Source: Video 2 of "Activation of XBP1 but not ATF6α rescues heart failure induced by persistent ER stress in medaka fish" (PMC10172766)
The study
The authors knock out AXER, a gene encoding an ATP/ADP exchanger in the ER membrane, in medaka fish, expecting this to disturb protein folding in the ER. They examine how the embryos develop, including the heart and circulation, and test whether constitutively active forms of the unfolded protein response factors XBP1 or ATF6α change what is seen.

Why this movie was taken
It belongs to a series of ten recordings of the caudal vein above the yolk, made at 5, 6, 7, 8 and 9 days post-fertilization (dpf) in AXER +/+ and AXER −/− medaka. This one is AXER +/+ (the wild-type comparison); by its place in the series it is 6 dpf. It is a single transmitted-light colour view with no fluorescent marker; elsewhere in the paper, blood flow is followed by the movement of red blood cells. It was filmed with a stereomicroscope and camera. 30 frames; the frame interval is not stated. Scale bar 75 µm.

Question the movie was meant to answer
How does blood move through the caudal vein above the yolk in AXER +/+ medaka at this stage?

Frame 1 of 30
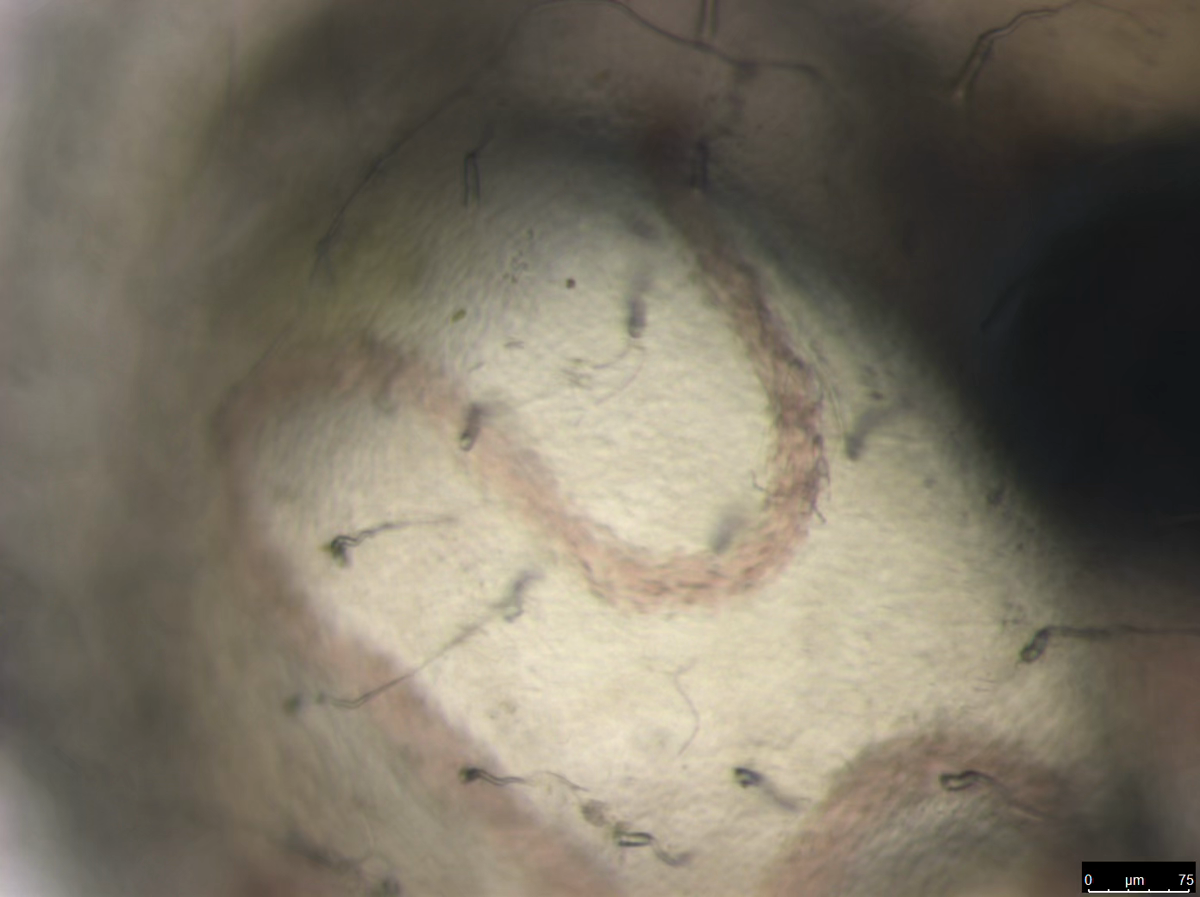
In this living medaka embryo, a blood-filled vein winds across the yolk, returning blood toward the heart. An endothelial tube encloses red blood cells, whose haemoglobin supplies the reddish contrast without any label. In medaka generally, the beating heart drives this circuit, and veins spread over the yolk also help the embryo take up nutrients and exchange gas before gills take over. The hooked, threadlike structures are most likely villi and filaments on the egg's chorion, lying above the circulation rather than within it; the large dark body beside the vein is probably the pigmented eye.

AXER carries ATP into the ER, where chaperones such as BiP need it to fold proteins. This wild-type embryo keeps that exchanger, so it sets the normal pattern of flow against which the knockout is judged.

At this moment the vein is open and well filled: red cells occupy the curved segment from wall to wall, with no gap or obvious clump, and where focus is sharpest they form short streaks running along the vessel's axis. Such alignment fits cells carried in a stream, but one frame cannot establish movement, direction or speed. Broader reddish bands at the yolk margins, less sharply focused, show that neighbouring stretches of vessel also hold blood.

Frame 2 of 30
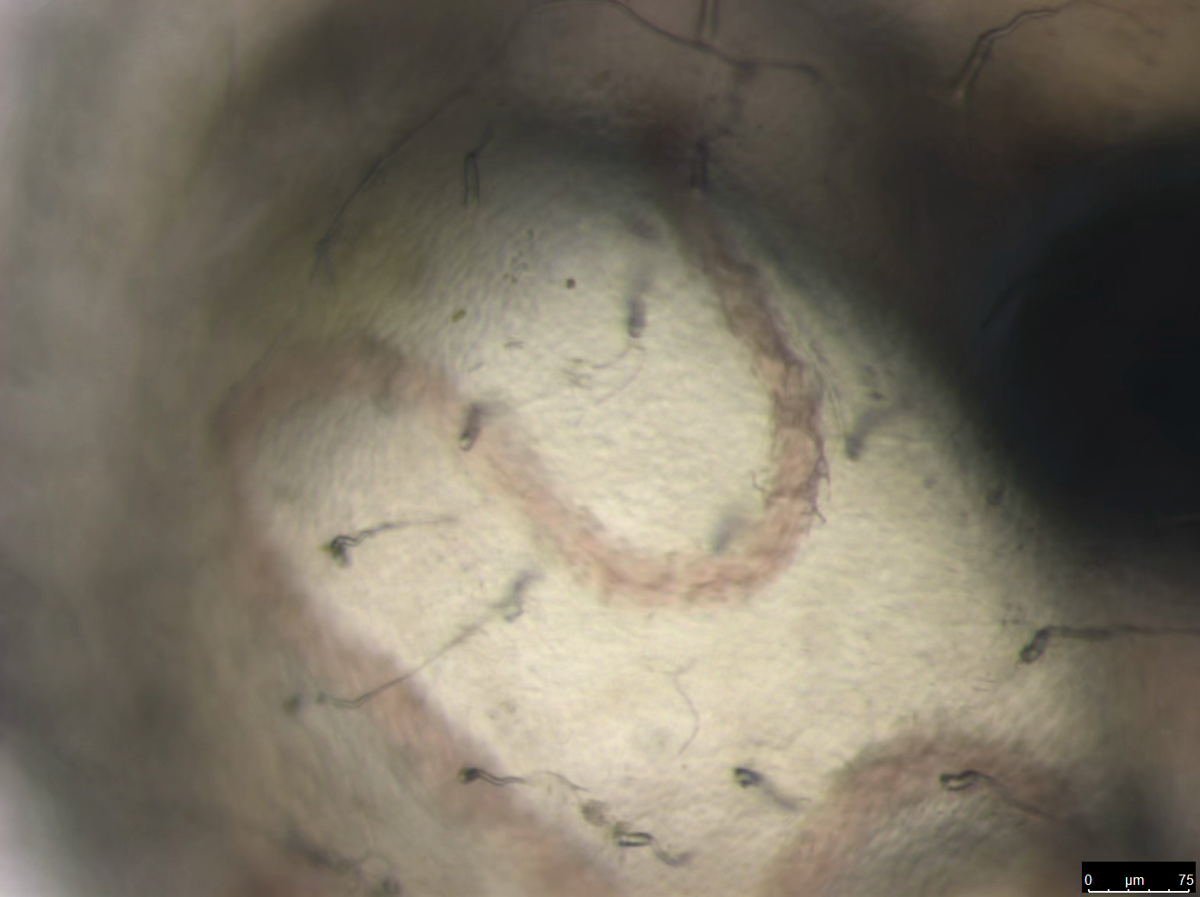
Blood is moving through the vein, away from the limb nearest the eye, around the bottom of the bend and into the limb leading away from it. The pattern of red cells from frame 1 reappears about 37 µm further along the vessel, partly rearranged, while the vein's course and the chorionic villi above it stay put. The blurred stretches of vein at the yolk margin carry cells onward in the same sense, and the last visible loop runs toward a reddish, blood-filled space below the eye. The vein is therefore probably returning blood to the heart, which in medaka lies between yolk and embryo [PMC3936829].

That space is paler than in frame 1, so it has lost red cells within one interval; a heart chamber or its inflow could do this, but one change does not show a beat.

The short streaks around the bend are now smoother, with a pale gap between cell groups, as expected of unevenly packed cells moving during the exposure. A pale patch in the limb nearest the eye keeps its place as cells pass, so it belongs to something fixed. Fine dark branches beside it probably belong to a pigment cell on the vein.

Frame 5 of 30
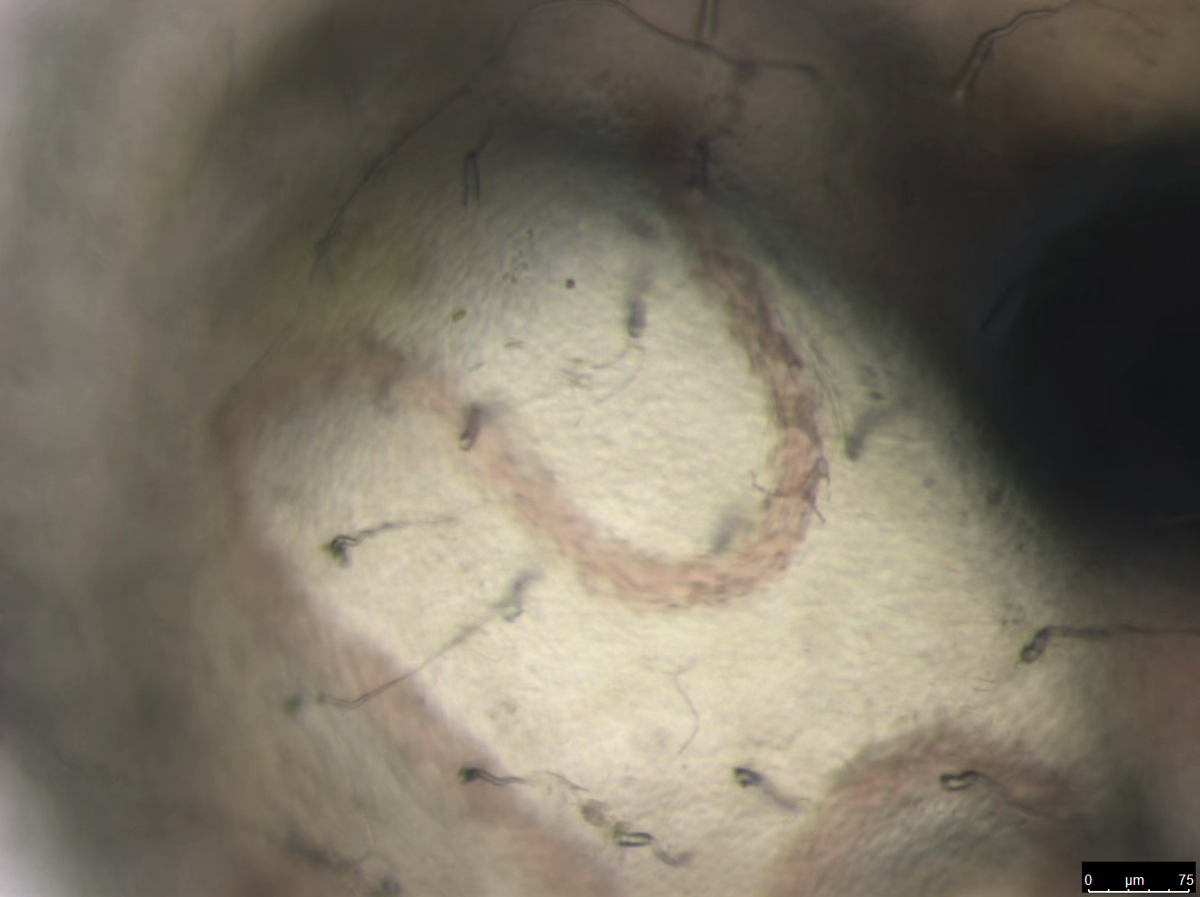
The blood-filled space below the eye empties further and then refills: it is palest at frame 3, reddens again at frame 4 and is full at frame 5, as deep as in frame 1. Two full states with an empty one between suggest a structure that pulses, most simply with the heartbeat, and its place at the downstream end of the vein makes an atrium or the inflow next to it likely.

Red cells keep streaming the same way through the open vein, moving roughly 35 to 50 µm along it in each interval. No stretch empties or accumulates a lasting clump, so inflow and outflow look balanced. Around the bottom of the bend, cells are smeared at frames 3 and 4 and return as shorter, more distinct flecks at frame 5, probably because they travel less far during that exposure; packing and orientation could add to this.

The pale patch beside the fine dark branches stays in place while cells change around it. It more likely reflects a local difference in vessel depth, or the edge of a pigment cell shading the denser stretch above, than anything carried in the blood.

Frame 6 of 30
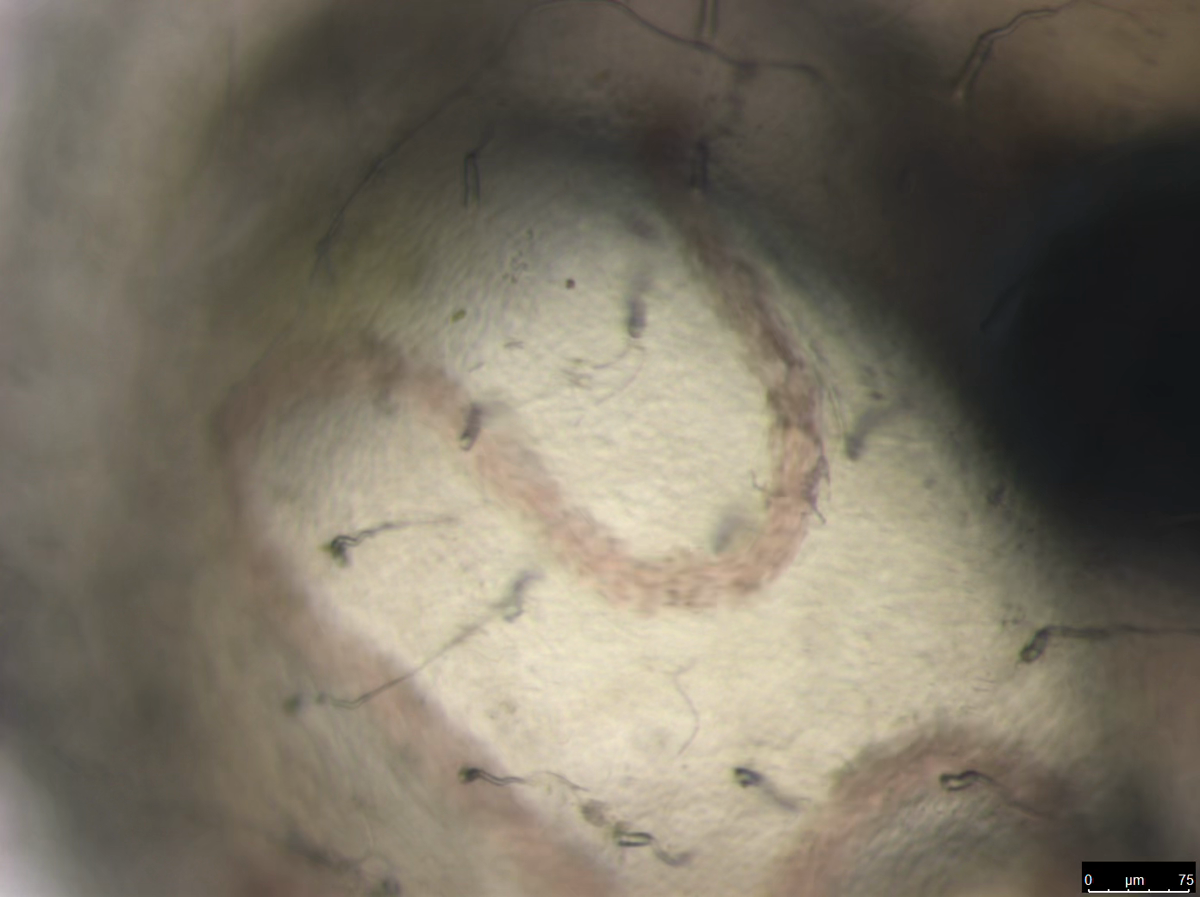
The blood-filled space below the eye is giving up red cells again, paling one frame after it was full, as it did from frame 1 to frame 2. Its neighbouring villus has not moved, so this is emptying rather than a shift of the embryo.

Red cells keep passing through the open, filled vein toward the limb leading away from the eye. Their pattern advances only about 32 µm along the vessel, the shortest step so far, which would fit venous return easing as the space empties, though one interval cannot establish it. Around the bottom of the bend the flecks are a little softer, with a slightly darker group at the lowest point, carried along with the rest.

The pale patch beside the pigment-cell-like branches is still there but narrower, with denser red-cell material along its inner side. A fixed feature, such as local depth or pigment shading, probably sets its position, while passing cells alter its outline.

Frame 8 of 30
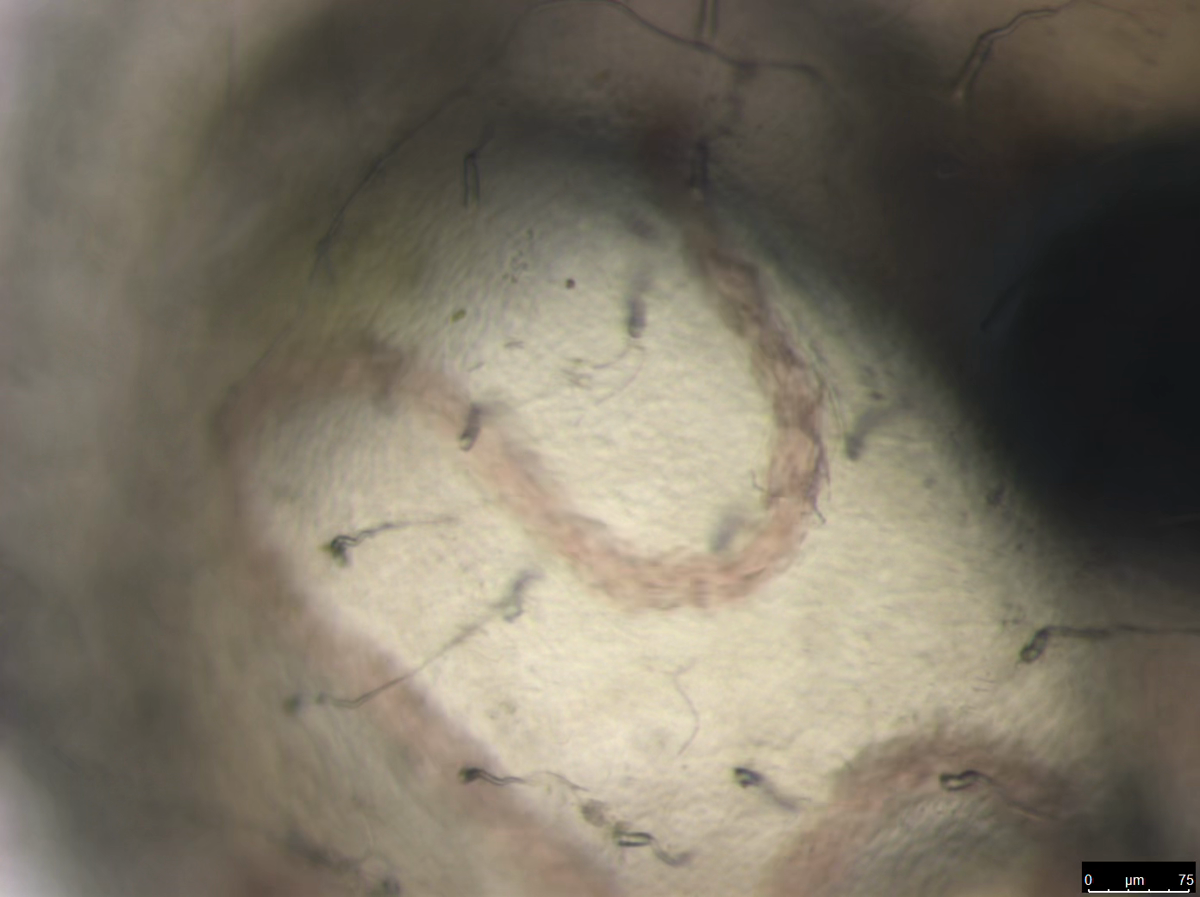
The blood-filled space below the eye completes its emptying and starts to refill: it is palest at frame 7 and has begun to redden again at frame 8. This repeats the order of frames 3 and 4, strengthening the case for a heartbeat-driven chamber or inflow.

Red cells continue downstream through the open vein at roughly 45 µm per interval, without stalling or backing up. In both limbs and around the bottom of the bend they are now finer and more smeared along the curve than at frame 6, as expected if they travel further during each exposure while the space refills. The wall-associated branches have not lost their sharpness, so defocus is a less likely cause.

On the limb leading away from the eye, the denser cells lie toward the inner side, with a paler margin outside. This fits orderly flow, with plasma and cells unevenly shared across the vessel's width, although vessel depth and focus could contribute. The column in the upper limb nearest the eye shows no lasting change in fullness, so the vein's calibre looks steady. The pale patch persists beside the branches, supporting a fixed cause for its position.

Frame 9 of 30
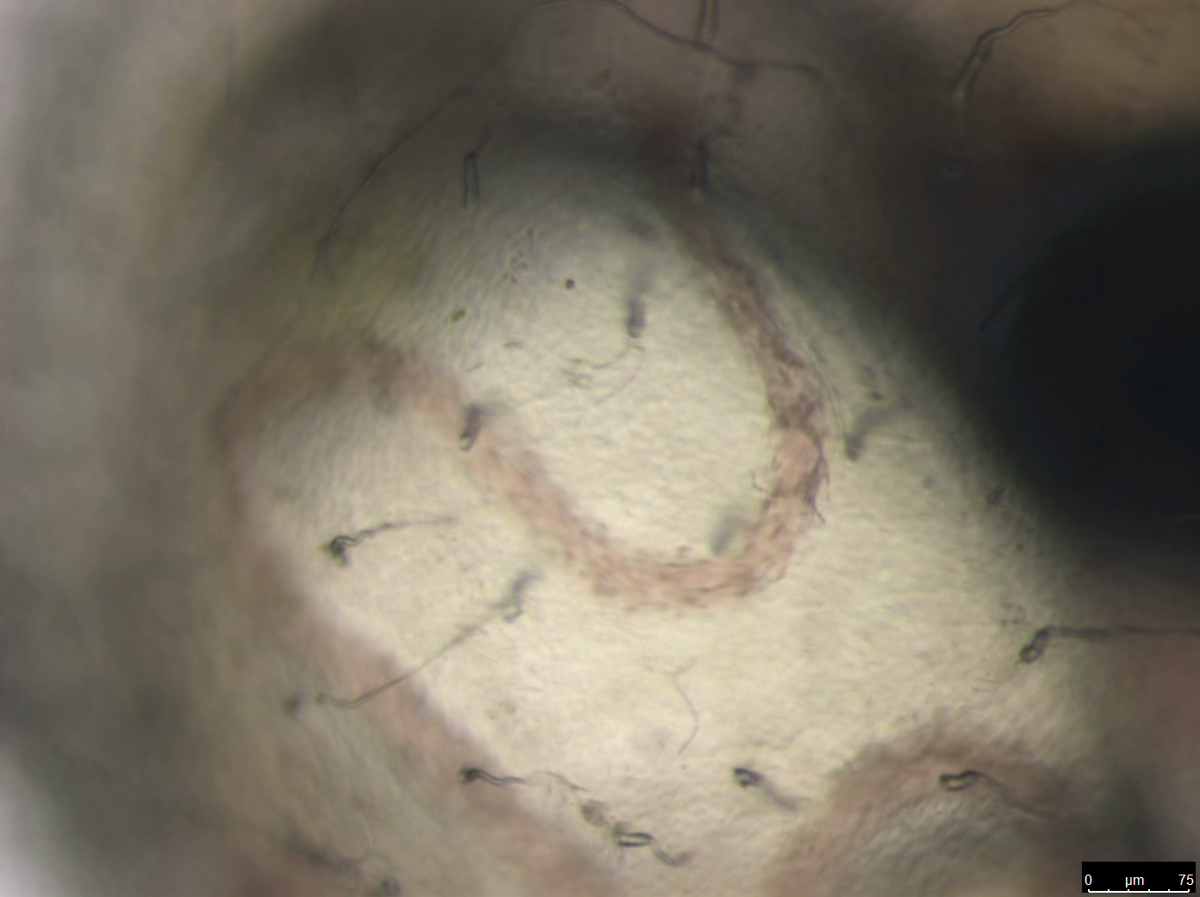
The blood-filled space below the eye is full again, reddening and spreading at frame 9 as it did at frames 1 and 5. Four frames separate each full state, so a regular, heartbeat-driven cycle is now more likely than chance; the atrium or its inflow is the best candidate, because the vein's blood runs toward it.

Red cells are still streaming through the open vein, about 43 µm further along than at frame 8, but they probably travelled more slowly during this exposure. Short, separate flecks have replaced the smears in the limb nearest the eye and, less clearly, around the bottom of the bend. The wall-associated branches look about equally sharp in both frames, so a focus change is a less likely cause. A shared change along much of the vein fits a phase of the heartbeat, as flecks also appeared with the filling at frame 5.

The upper part of the limb nearest the eye looks narrower and patchier, probably because a more loosely packed stretch of cells is passing rather than because the vein has narrowed.

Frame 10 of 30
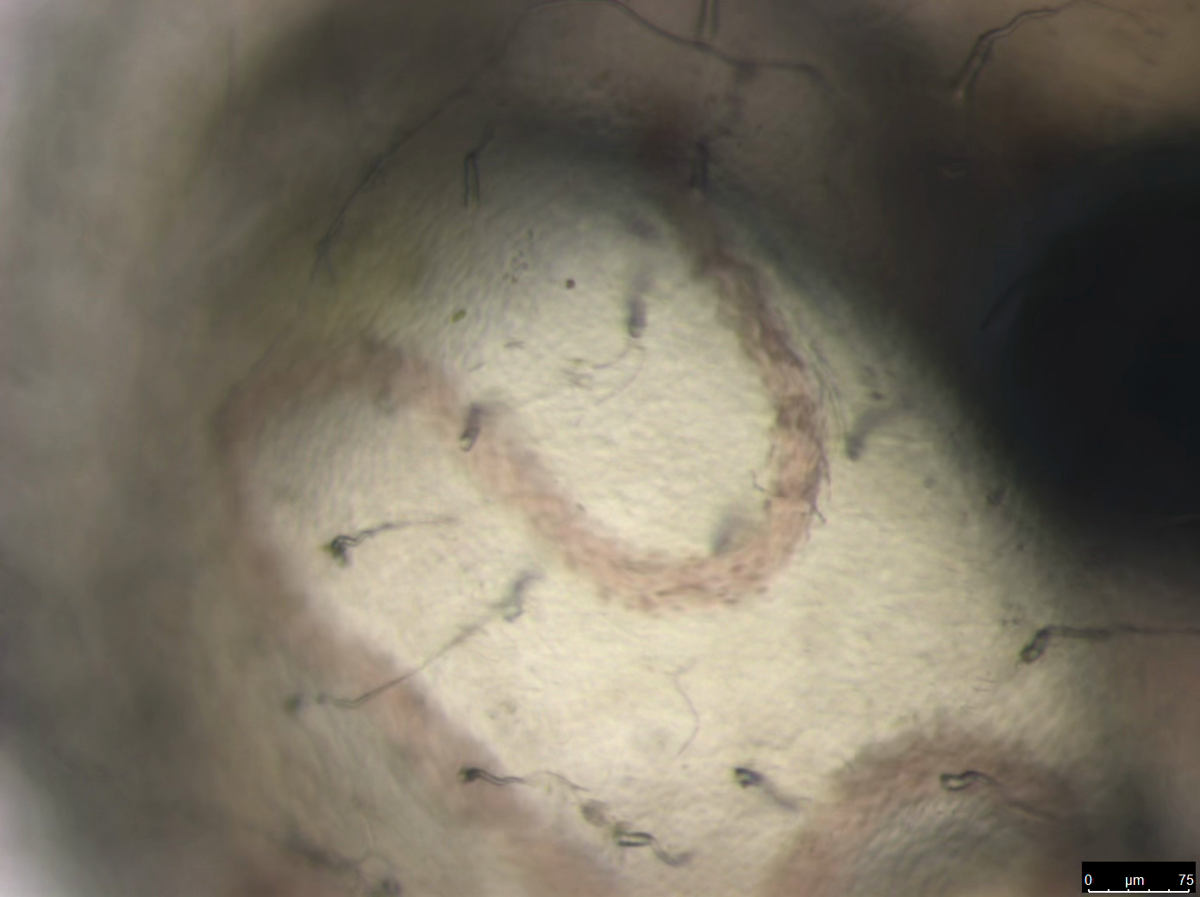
The blood-filled space below the eye empties once more, paling one frame after filling, just as at frames 2 and 6. This makes repeated filling and emptying, rather than a single fluctuation, the reasonable reading.

Red cells continue to stream downstream through the open vein, and a denser column now occupies the upper part of the limb nearest the eye, where frame 9 showed a narrower, patchier one. Cells therefore arrive unevenly in a vessel of steady calibre; random variation in packing could produce this, and nothing yet ties it to the beat.

Around the bottom of the bend many short, dark flecks remain distinct, so flow probably stays in its slower phase as the space begins to empty, although packing and orientation also affect texture. Beside the wall-associated branches, darker cell material now breaks up the lower part of the pale patch, showing that cells pass beneath or beside it.

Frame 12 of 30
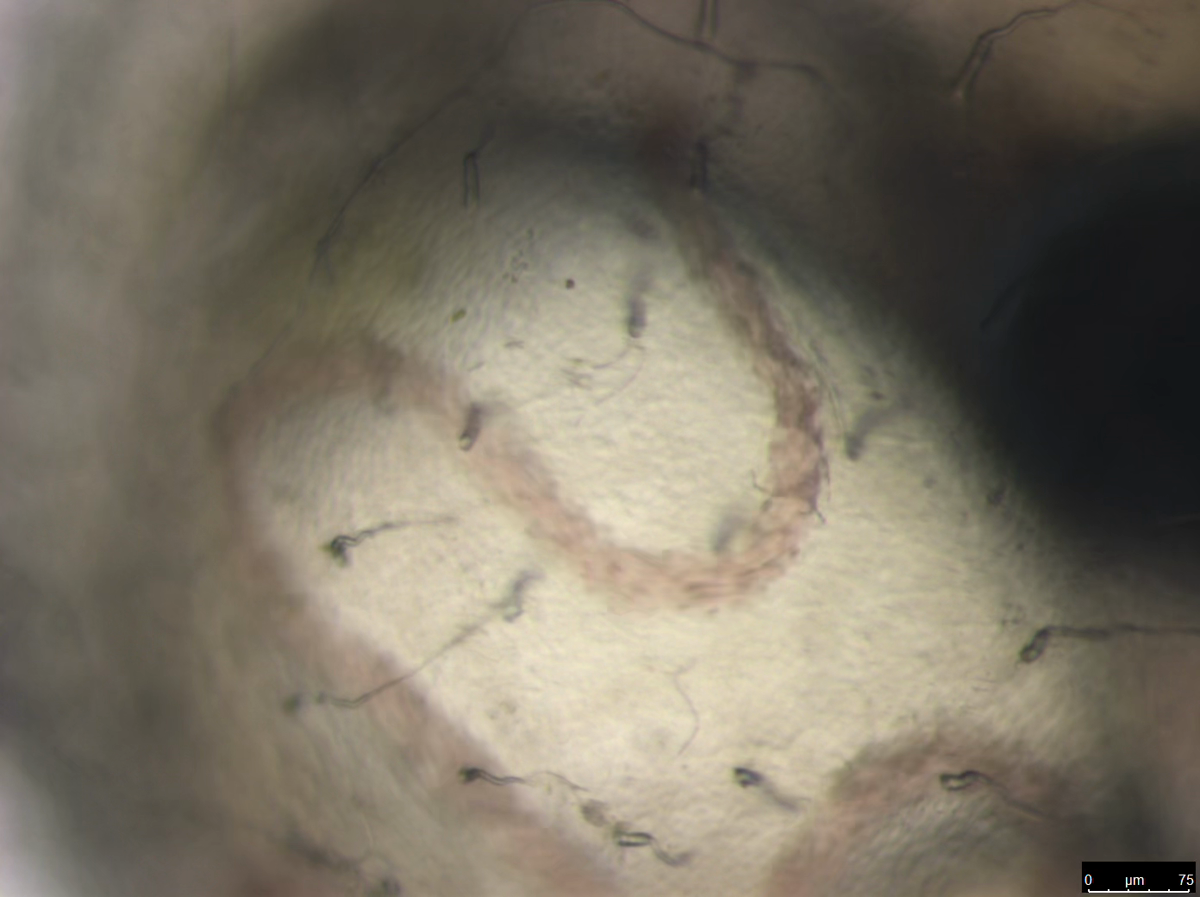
Red cells stream through the vein in loosely packed groups separated by plasma, and they are probably moving faster than at frame 10. Their pattern shifts downstream by about 40 µm to frame 11 and 50 µm to frame 12, while the blood-filled space below the eye reaches its palest at frame 11 and starts to redden again at frame 12. Quicker venous flow while that space refills is what a relaxing atrium drawing in blood would produce.

In frame 11, a paler break divides the cell column at the lowest point of the bend, with a dense cluster on the side nearest the eye. By frame 12 the column has moved on and cells fill that stretch again. A gap that clears this quickly, while the vessel's course and wall-associated branches stay put, is probably plasma carried with the blood, rather than a constriction or a clot.

Around the bend, the short flecks of frame 10 have become longer smears along the curve, which fits faster travel during the exposure, though cell alignment could also lengthen them.

